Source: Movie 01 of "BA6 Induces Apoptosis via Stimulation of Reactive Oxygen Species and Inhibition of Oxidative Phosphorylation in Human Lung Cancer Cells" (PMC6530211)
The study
The authors treat cultured human cancer cells, mainly the A549 lung carcinoma line, with BA6 (heteronemin), a sesterterpene from a marine sponge, and test its effects on cell viability, reactive oxygen species and mitochondrial function.

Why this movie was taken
It follows living A549 cells directly after the drug is added, to complement stained and flow cytometry assays. Cells were seeded overnight in a glass-bottom dish and filmed with a Nanolive 3D Cell Explorer, a holographic tomographic microscope. No fluorescent marker is described for this movie; the image is greyscale, and in this type of microscopy contrast comes from differences in refractive index. Single panel; no untreated control is shown in this file. Filming began immediately after 10 µM BA6 was injected, with one image every 3 min for a stated 3 h (the file has 58 frames). No clock is printed. Scale bar 20 µm.

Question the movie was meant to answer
Do the shape, attachment and internal appearance of A549 cells change during the first hours in BA6, and if so how, when and in which cells?

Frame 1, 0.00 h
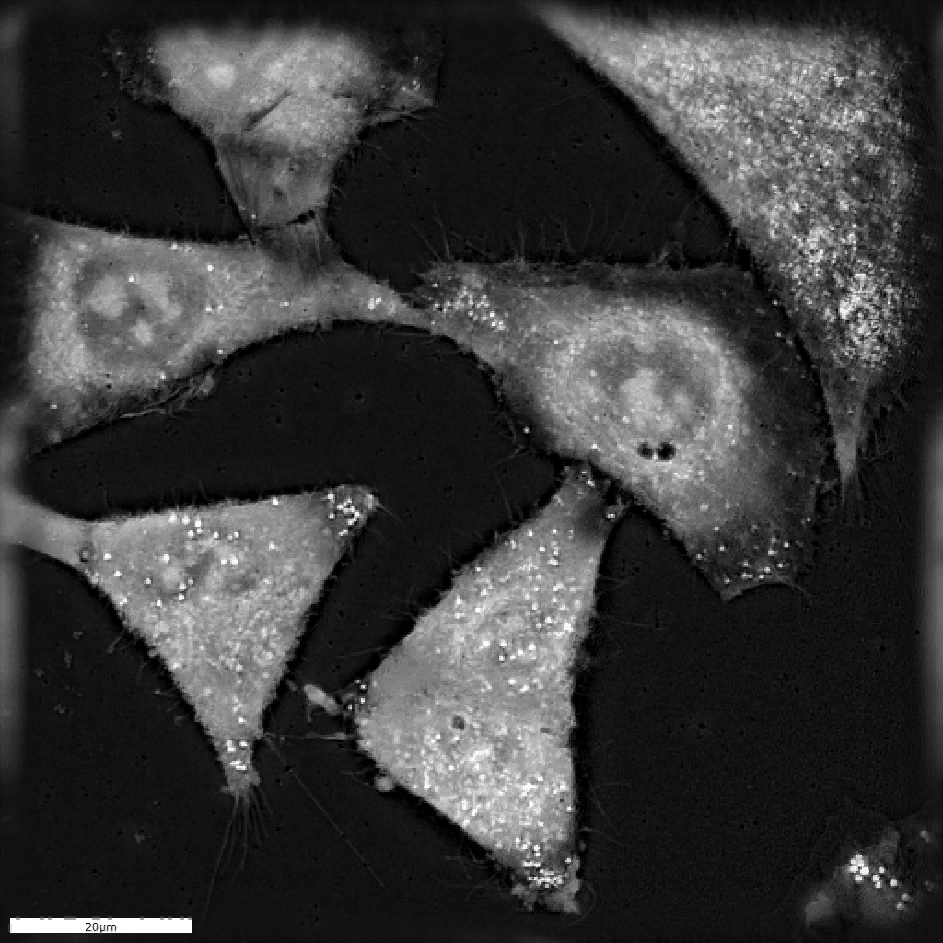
These are A549 lung carcinoma cells, adherent epithelial cells that hold themselves flat by pulling with actomyosin against integrin adhesions to the glass, a tension that costs ATP and needs an intact cytoskeleton. With no label, contrast follows refractive index, so protein- and lipid-dense structures stand out. BA6 has just been added, and the movie asks whether the redox and mitochondrial stress tested in the study's other assays is accompanied by loss of spreading, membrane integrity or internal order.

For now the cells look attached and spread. They are drawn into triangles and spindles between anchored corners, with straight or inward-curving edges that indicate tension. Fine filopodia or retraction fibres fringe their margins, and several neighbours touch through tapered processes. The lower central triangle already carries one round bleb on its flank and lumpy knobs at its lower tip, so some cortical instability is present from the first image. Two cells clearly show an intact nucleus with dense nucleoli, one ringed by granular cytoplasm probably rich in ER and mitochondria. The compact, highly refractile granules, many gathered at cell tips, are probably lipid droplets, or lamellar bodies, which A549 cells can make; refractive index alone cannot separate them. Two low-index vacuoles beside one nucleus, and smaller spots in the lower central triangle, were already present, so they cannot simply be credited to the drug. The cells differ in granularity from the outset, and without an untreated control each must serve as its own baseline.

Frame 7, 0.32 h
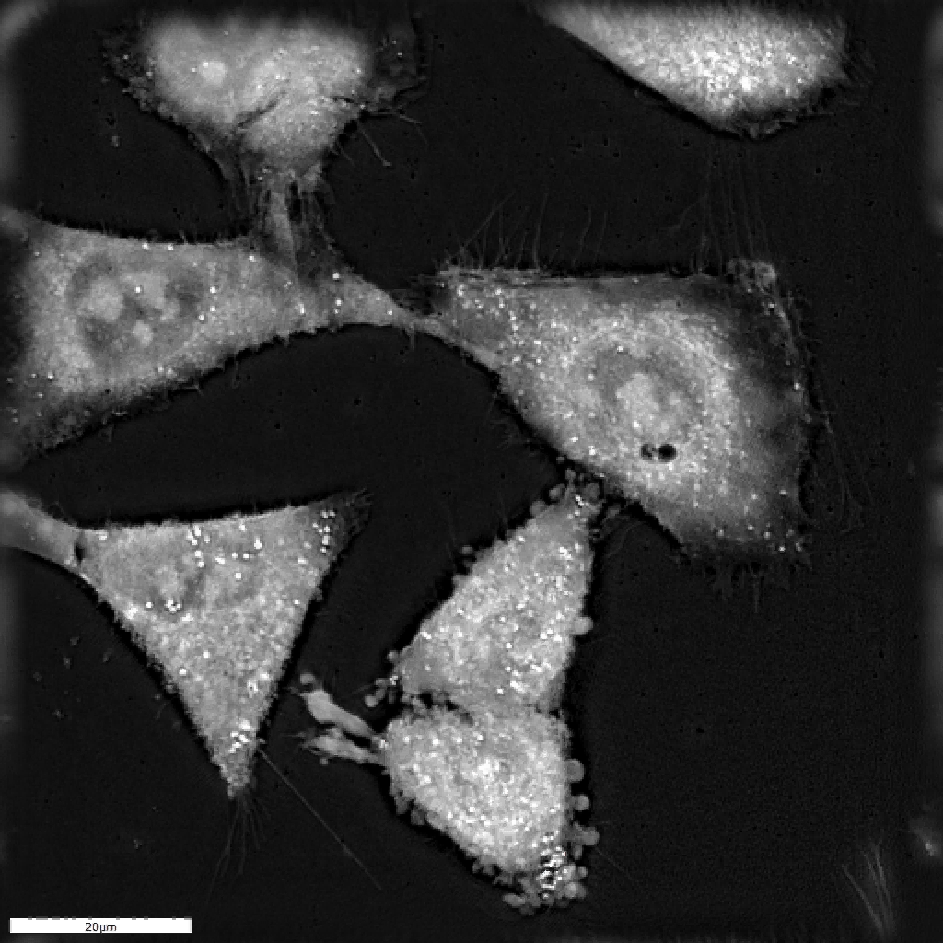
Contraction is beating adhesion in several cells within minutes, though unevenly. The large granular cell at the upper right recoils fastest: its area in view falls by over 40% in the first 6 min, then it stalls on taut retraction fibres stretched to its neighbour. By 0.32 h its edge is blunt, yet the fibres still span the gap. As its volume packs into a smaller footprint it looks denser. So fast a recoil suggests stored tension freed when tail adhesions let go, which migrating cells can also do without a drug. The partly visible cell at the lower right withdraws from view by 0.21 h, leaving fibres behind.

The lower central triangle is evidently two cells: a cleft deepens between two nuclei. The few knobs at its lower tip become many round blebs by 0.05 h and spread around both margins, probably where cortical pressure lifts membrane off weakened actin. Threads on the lower partner's left side also swell into thick fingers.

The cell with the vacuoles and the left triangle lose only their corners, and no cell visibly lyses. Rho/ROCK-driven contractility or failing adhesions could explain this; without a control, disturbance from the injection remains possible.

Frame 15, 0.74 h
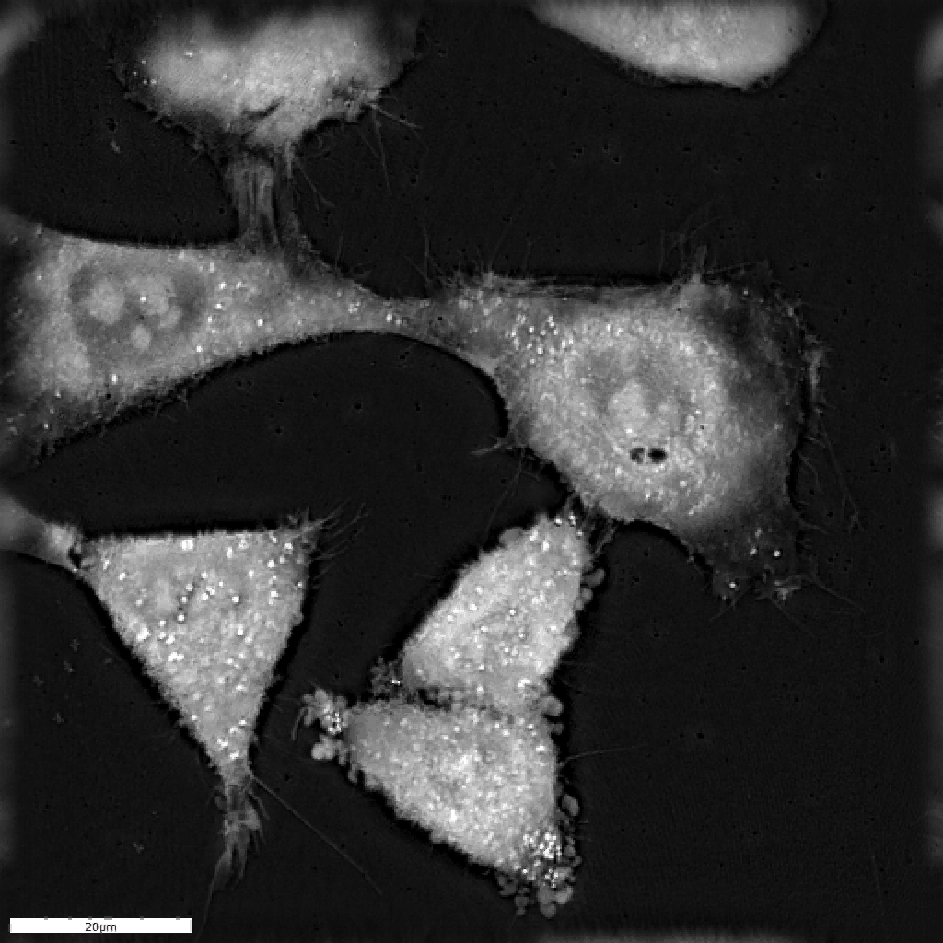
Retraction continues, but some cells are also protruding, so they have not simply lost their motility machinery. From about 0.5 h the vacuole cell pushes a thin lamella out at its lower right corner while its opposite side draws in. The left triangle first contracts, losing about an eighth of its footprint between 0.32 and 0.53 h and looking denser as it narrows, then from about 0.65 h extends a thin sheet from its lower tip. Both protrusions need actin assembly and therefore probably still-available ATP.

The tethers from the upper right cell still span the gap at 0.53 h and let go by 0.63 h, leaving short stubs on the neighbour, as that cell withdraws further and becomes smooth-edged. The top cell also retracts, stretching its bridge to the neighbour into parallel strands.

In the pair, the swollen fingers collapse into granule-laden bleb clusters, mainly at corners and beside the cleft, consistent with local cortex failure. Their interphase-like nuclei, seen at 0.37 h, argue against mitosis, though recent sisters are possible. The left cell's nucleus stays intact, the vacuoles have not enlarged, and no cell lyses.

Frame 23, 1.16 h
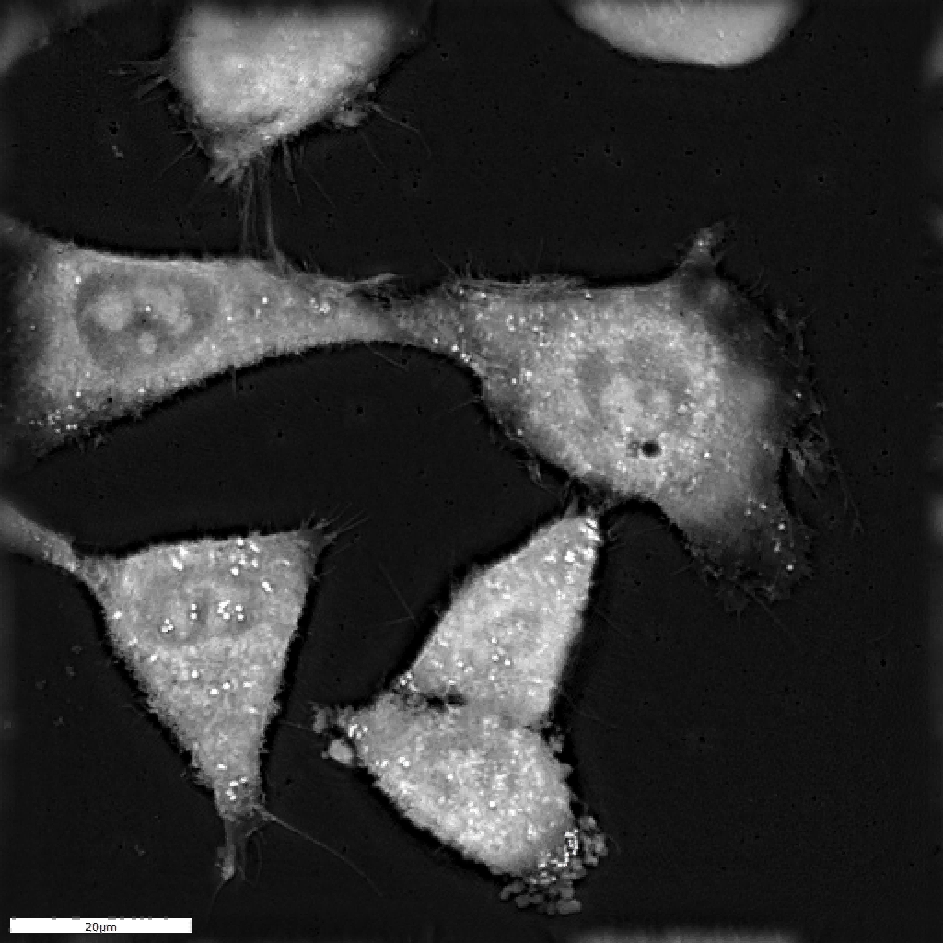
The pair's blebs are turning over, which means the cortex beneath them can still be rebuilt. The upper partner loses nearly all its marginal blebs by about 1.0 h and becomes a smooth-sided taper, its granules packing into the tip that touches the vacuole cell. The lower partner keeps blebs at two corners, though large ones at 0.89 h have gone or shrunk by 0.95 h. In other cells a bleb swells for 10–30 s and is pulled back over 1–2 min by a re-formed actin cortex (PMC4632591), so most blebs here probably come and go between images. This argues against early necrosis; a few may instead have been shed. The cleft opens further on one side, but the cells remain joined.

The top cell keeps contracting: its bridge, a sheet of strands at 0.89 h, is one dense blade and a few strands by 0.95 h, and by 1.11 h the blade has pulled back into its blunt tip, leaving the strands. The left triangle's granular cytoplasm fills its lower process, suggesting flow into the earlier protrusion. The vacuole cell's outer edge draws in, yet from about 1.0 h a broad spike stands on its upper corner, where the old tethers ended. Its vacuoles look smaller and one has turned faint. Visible nuclei remain intact.

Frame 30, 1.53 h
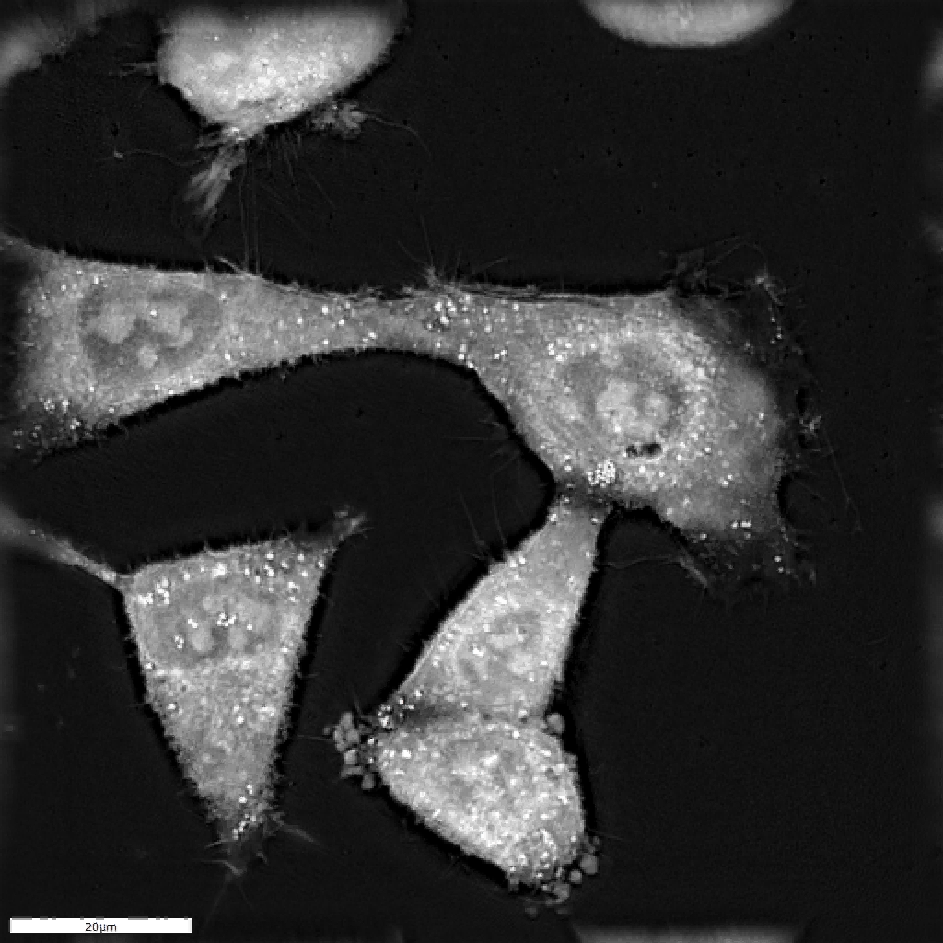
The cells are now redistributing tension and protrusion rather than simply shrinking. The top cell shows both: its body keeps receding, yet after 1.26 h the tip into which its bridge collapsed puts out a frayed, sheet-like process, probably new actin assembly, beside the last strands. A second, compact process stands on its right margin from about 1.37 h. The left triangle swaps sites, losing its lower process while its upper right corner extends and its left stalk stretches.

In the lower partner, the left bleb cluster collapses to spikes by 1.26 h and regrows by 1.47 h, supporting repeated cortical failure and repair. Blebs thin at its lower tip as that tip rounds, but reappear beside the cleft, which is no longer widening. The upper partner's contact with the vacuole cell broadens: the granule cluster packed in its tip at 1.32 h lies past the old boundary, over the neighbour's cytoplasm, by 1.47 h, so the tip is probably sliding over or under its neighbour.

The vacuole cell resorbs its upper spike as the neck joining it to the left cell thickens to about 5 µm. Both vacuoles persist, less regular by 1.53 h. A tiny low-index spot appears in its largest nucleolus around 1.3 h and stays. Nuclei and nucleoli remain distinct, and no cell lyses.

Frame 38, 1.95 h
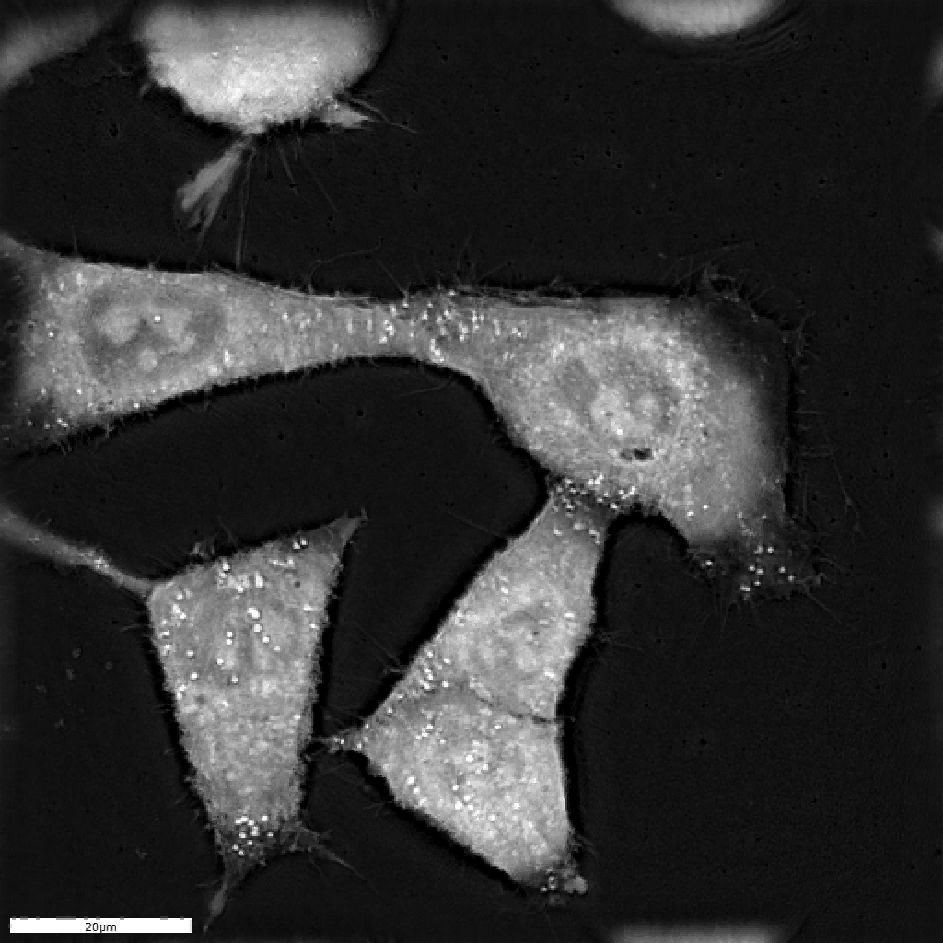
The pair is recovering from blebbing and spreading again. The lower partner's left bleb cluster shrinks from about 1.68 h and is replaced by 1.95 h with a pointed process reaching toward the left triangle, with fine fibres at its tip. The blebs beside the cleft are gone by 1.68 h, leaving only a few at the lower tip. Blebs aside, the pair's footprint is back to about 95% of its starting value, from a low near 86% at about 0.6 h, and the cleft becomes a thin seam as the two cells press together. Actin has probably rebuilt and re-anchored the cortex, so the early blebbing was at least partly reversible. Adaptation to BA6 or recovery from injection could both explain this.

The left triangle broadens and drives out feet at its lower end, and a small low-index spot, possibly a vacuole, appears below its nucleus at 1.68 h. Another tiny one is now distinct in the upper partner's nucleus. The vacuole cell fills in the notch on its outer edge, while granules gather in its lower corner. Its vacuoles look smaller, though focus may contribute; the spot in its nucleolus persists.

The top cell still recedes, keeping its forked process, and the upper right cell withdraws further, so responses are diverging. No cell lyses.

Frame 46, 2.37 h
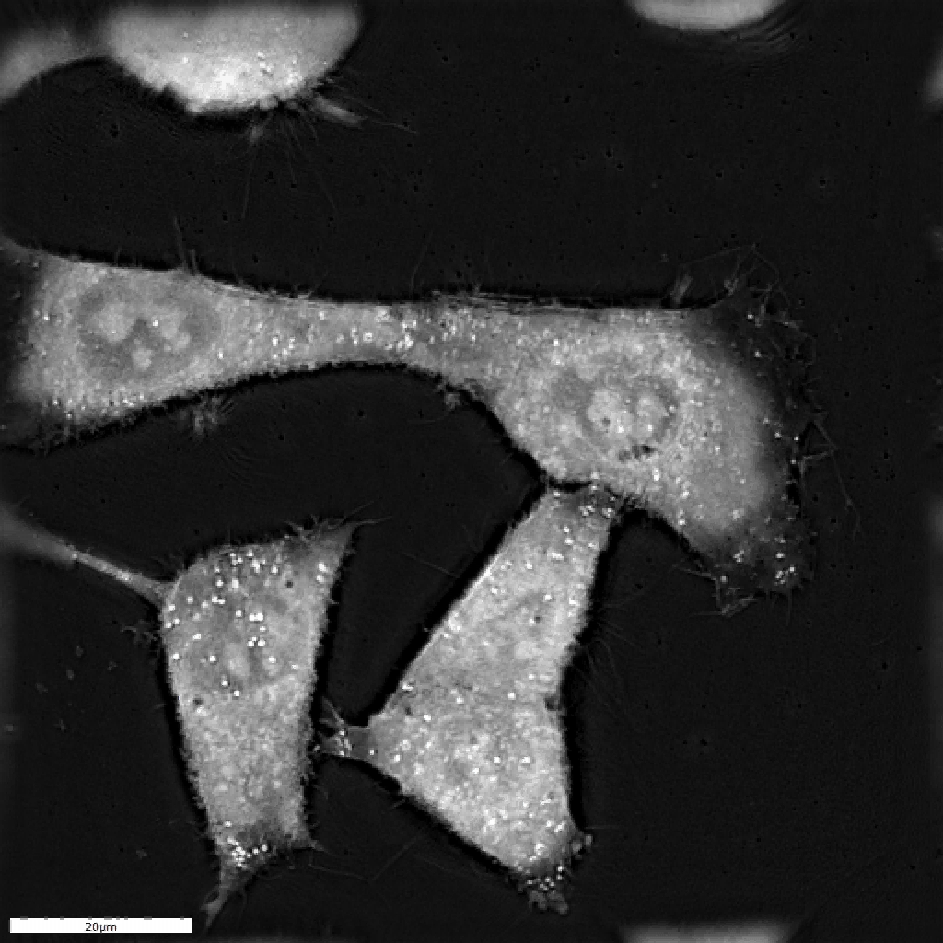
Protrusion and retraction remain local, so the cells still have working motility machinery but do not respond in step. The top cell loses the forked process: it narrows from 2.00 h, is a thin, beaded strand from 2.21 h and is gone by 2.37 h, leaving fibres. Its adhesions probably never matured enough to resist the body's pull. The separate compact process on the same cell's right margin stays anchored.

The lower partner's left process repeatedly changes shape, with small knobs at 2.11 and 2.32 h, then opens by 2.37 h into a thin, granule-containing sheet beside the left triangle. Granules gather at the pair's shared left corner until 2.21 h, then disperse, probably through cytoskeletal transport or flow. Small blebs persist at the lower tip and the pair's footprint slips back by about 5%, so recovery is incomplete.

The vacuole cell's dense body draws inward while a thin, granule-dotted margin stays spread outside it; its paler vacuole keeps fading. The left triangle rounds its stalk-side corner and keeps the low-index spot below its nucleus, with another showing near its upper edge by 2.37 h. A spot also becomes distinct in the lower partner's nucleolus at about 2.26 h. Visible nuclei remain intact and no cell lyses.

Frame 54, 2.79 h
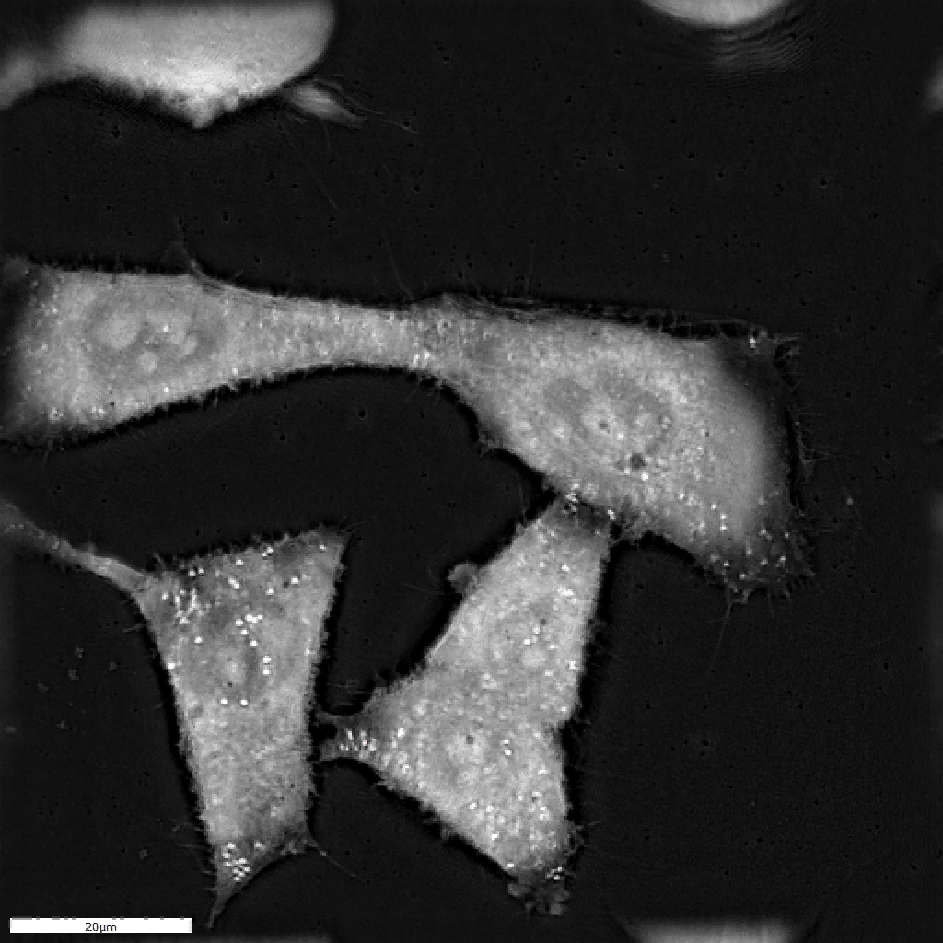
The pair goes on breaking and repairing its cortex, so its recovery is unstable. Blebs reappear beside the cleft at 2.53 h and are nearly gone by 2.63 h, while the upper partner puts out a new bleb on its formerly smooth left flank by 2.74 h. The lower partner's left sheet first shrinks to a granule-packed tip, then splits into two prongs by 2.79 h, so it can probably still assemble actin there.

In the vacuole cell, the paler of the two vacuoles fades almost away while the darker one, lobed at 2.42 h, becomes a single round body by about 2.58 h. Their combined area shows no lasting gain, so loss of one vacuole, or its passage out of the optical section, fits better than fusion. The spots in its nucleolus and in the lower partner's persist. Its thin outer margin narrows.

The left triangle re-broadens its stalk corner, undoing the earlier rounding. The top cell's body recedes further, while the short blade on its right margin stays anchored and lengthens as the body pulls away. Nuclei remain visible and no cell lyses.

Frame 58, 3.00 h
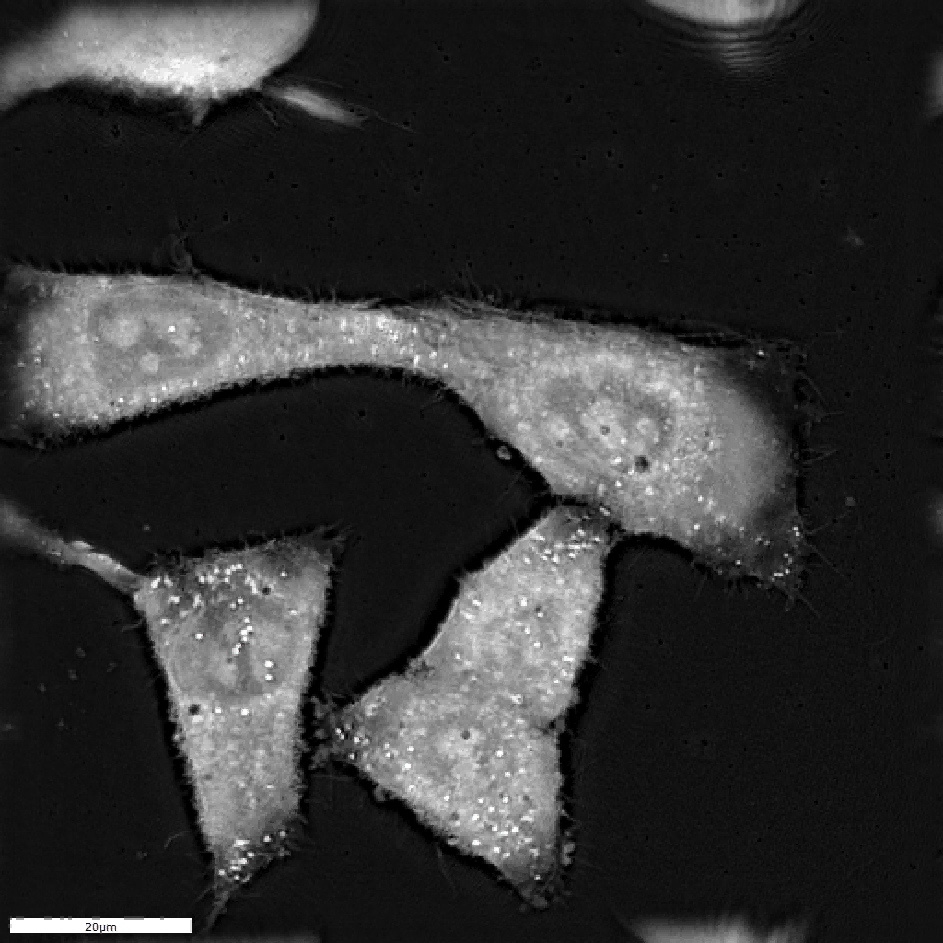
The cells reach 3 h still repairing and remodelling their edges, so BA6 has not stopped cortical actin from working. The upper partner resorbs its new flank bleb by 2.84 h, within one 3-min interval. The lower partner's two prongs give way to one granule-containing tip, which ends as a cluster of small knobs rather than a stable adhesion, and the pair's outer notch sharpens at 2.95 h. Granules spread through its lower body, by transport or a focus shift.

The left triangle withdraws its lower right foot by 2.89 h, narrowing that end. The low-index spot below its nucleus, followed since 1.68 h, and the one near its upper edge are both still there, so they are probably small new vacuoles, perhaps endosomal or lysosomal. The spots in the nucleoli of the vacuole cell and lower partner also remain and travel with their nuclei, so they are unlikely to be dust or noise, though vesicles lying over the nucleus are not excluded.

The vacuole cell keeps its single vacuole, and a bleb on its inner margin looks nearly detached. The top cell recedes, leaving its blade anchored. Visible nuclei stay intact and no cell lyses: three hours bring uneven retraction and unstable edges, not visible death, and without a control BA6 cannot be firmly blamed.

